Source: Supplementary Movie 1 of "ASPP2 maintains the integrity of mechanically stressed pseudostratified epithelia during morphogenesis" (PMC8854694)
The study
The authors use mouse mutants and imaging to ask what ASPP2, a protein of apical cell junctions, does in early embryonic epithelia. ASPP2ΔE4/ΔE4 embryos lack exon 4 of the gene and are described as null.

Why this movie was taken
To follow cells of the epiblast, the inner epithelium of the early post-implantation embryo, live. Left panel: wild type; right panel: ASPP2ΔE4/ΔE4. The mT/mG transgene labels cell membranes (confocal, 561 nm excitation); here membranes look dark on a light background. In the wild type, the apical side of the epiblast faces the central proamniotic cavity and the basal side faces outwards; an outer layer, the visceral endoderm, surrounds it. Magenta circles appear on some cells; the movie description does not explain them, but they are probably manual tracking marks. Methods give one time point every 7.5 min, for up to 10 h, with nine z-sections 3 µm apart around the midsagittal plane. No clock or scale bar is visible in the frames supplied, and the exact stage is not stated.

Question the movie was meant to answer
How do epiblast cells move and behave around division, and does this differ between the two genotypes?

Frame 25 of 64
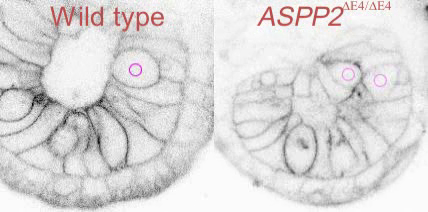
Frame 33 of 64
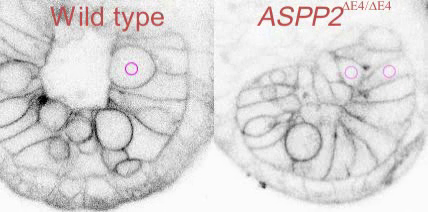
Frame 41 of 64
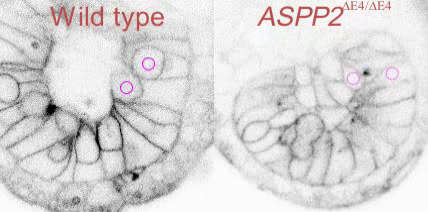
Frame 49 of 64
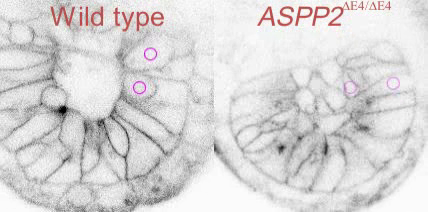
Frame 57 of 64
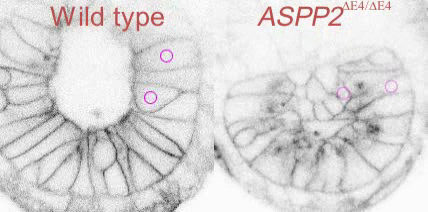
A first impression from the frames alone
Stacked mutant sisters take opposite fates: the basal one becomes a column, the apical one shrinks into the central cluster. Seen: the sisters start at similar size along the apical-basal axis. The basal one becomes a column within about 30 min. The apical one keeps no visible basal extension and its profile narrows to less than half over about 75 min, while both wild-type sisters look columnar within about 15-30 min of being seen. Inference: ASPP2 is needed less for rounding or cytokinesis than for sending the apically placed daughter back into the layer. Being apical may be the disadvantage, because that daughter may have inherited no basal process or anchored junction. Only one mutant division is marked, and single planes can hide thin processes.

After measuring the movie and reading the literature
Apical mutant daughter fails to rejoin its layer
In the one marked ASPP2-mutant division (1 of 1), the basal daughter becomes a tall column again while the apical daughter stays among the cells crowding the centre, which is the published result that this movie was made to show.

Epiblast cells round up near the central cavity, divide, and normally both daughters lengthen again to span the layer. The first reader saw that in the ASPP2 mutant the basal sister of one marked pair does this while the apical sister stays central and shrinks.

What cannot be tested comes first. The movie shows one plane and one marked pair per genotype. Volume, a hidden basal process and the cause of the failure are out of reach.

What is seen holds, in 1 of 1 mutant pair. Frames 21-61 cover 75 min. With hand outlines the basal sister keeps about 800-930 px while its aspect ratio rises from 1.06 to 3.95 in 30 min. The apical sister starts at 676 px, stays near 480-560 px to 30 min, then falls to 103 px. No basal extension is visible. It begins 15 px more apical than the mother, first moves 7 px basally, holds still, then drifts about 10 px inwards. So this cell mainly fails to return; there is little active inward movement.

The wild-type pair is a useful control. It is oblique, and its more apical sister is born 63 px from the basal boundary, close to the mutant's 68 px. In 37.5 min it returns to 43 px; the mutant sister reaches only 63 px. It is slower to lengthen than the first reader said, still round at 22.5 min. Panel scales may differ, and this is one cell each.

The shrinkage should not be read as volume loss: leaving the plane or squeezing is likelier.

The paper already contains the finding. Fig. 4a shows this very division and says that one daughter fails to reintegrate. In the text and Fig. 4c,d, 33 of 66 mutant daughters move apically, 29 of the 33 being the more apical sister, against 51 of 56 control daughters moving basally; division angle and position do not change. The absent-basal-process idea is in the Discussion and reviewer reply, which admit that it could not be resolved. The authors favour junctional actin (Figs 2 and 7), though a reviewer found the live actin data unconvincing. Scoring was not blinded.

Related precedents are epidermal endfeet that predict apical daughter re-orientation and fly follicle cells that need lateral adhesion to reintegrate.

Left as new is a two-step time course from one cell in one plane. Outlining daughters through the existing z-stacks would test it. Verdict: a real observation that is the headline result of its source; why the apical daughter is at a disadvantage remains open.

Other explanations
1. The profile shrinkage is the cell leaving the optical plane or being squeezed, not loss of volume. For: it collapses only after 30 min, as the cluster reorganises and blurs. Against: the basal sister keeps about 800-930 px in the same plane, though that does not exclude local z-movement. About 70% for most of the shrinkage; does not explain failure to become a column.
2. A thin basal process is hidden by z or blur. Not excluded: one plane shown of nine z-sections 3 um apart. About 25%.
3. Division orientation alone. For: the mutant pair is more stacked (birth offset from the basal boundary 35 px against 22 px in wild type). Against: the more apical wild-type sister was born almost as far from the boundary (63 against 68 px) yet returned; the paper finds equal division angles, and most control apical daughters move basally (Fig. 4c,d). About 8%.
4. No free apical space or crowding: the mutant centre is already full at frame 1, so the daughter could be held there as a consequence of earlier cell accumulation rather than by its own defect. Against: wild-type epiblast is also dense. One movie cannot separate these; about 25% as a contributor.
5. The apical daughter is dying. Very few cleaved caspase-3 cells at E6.5 in epiblast-specific mutants, more in the centre at E7.5; no fragmentation seen. About 7%.
6. Marker misassignment. The ring follows a continuous profile and Fig. 4a marks the same cells. About 7%.

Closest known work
PMC8854694 (opened; source and nearest): same movie, same division, same conclusion and same basal-process hypothesis. Left as new: only a profile-area and position time course for one pair per genotype.
PMC6959978 (opened in part): mouse epidermis; a basal endfoot on the apical daughter predicts planar re-orientation and its loss the opposite; afadin, vinculin and alpha-E-catenin are required for correction. Same idea about basal contact; different tissue, no ASPP2.
PMC11075550 (opened in part): fly follicle cells born apical to the layer reintegrate through Fas2/Nrg; loss leaves apically placed cells. Same kind of failure; different molecules, cuboidal tissue.
PMC3704669 (opened in part): mouse epiblast INM and division directions; no daughter-fate comparison in the passages read.
PMC5702049 (opening only): sister separation and basal tethering in normal intestinal organoids.

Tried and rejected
Watershed around the markers: returned the magenta ring (about 110 px) in many frames, including clear wild-type cells. Movies 2 and 4 as repeats: unsuitable. A second mutant division: furrow visible, daughters lost to blur. Brightness drift: the mutant panel mean changes only from 224 to 220 over frames 1-55, too little to explain shape change. My earlier description of the wild-type pair as side by side was wrong: it is oblique, and using it as a control strengthened the genotype reading. Seven searches gave no closer precedent than those named.

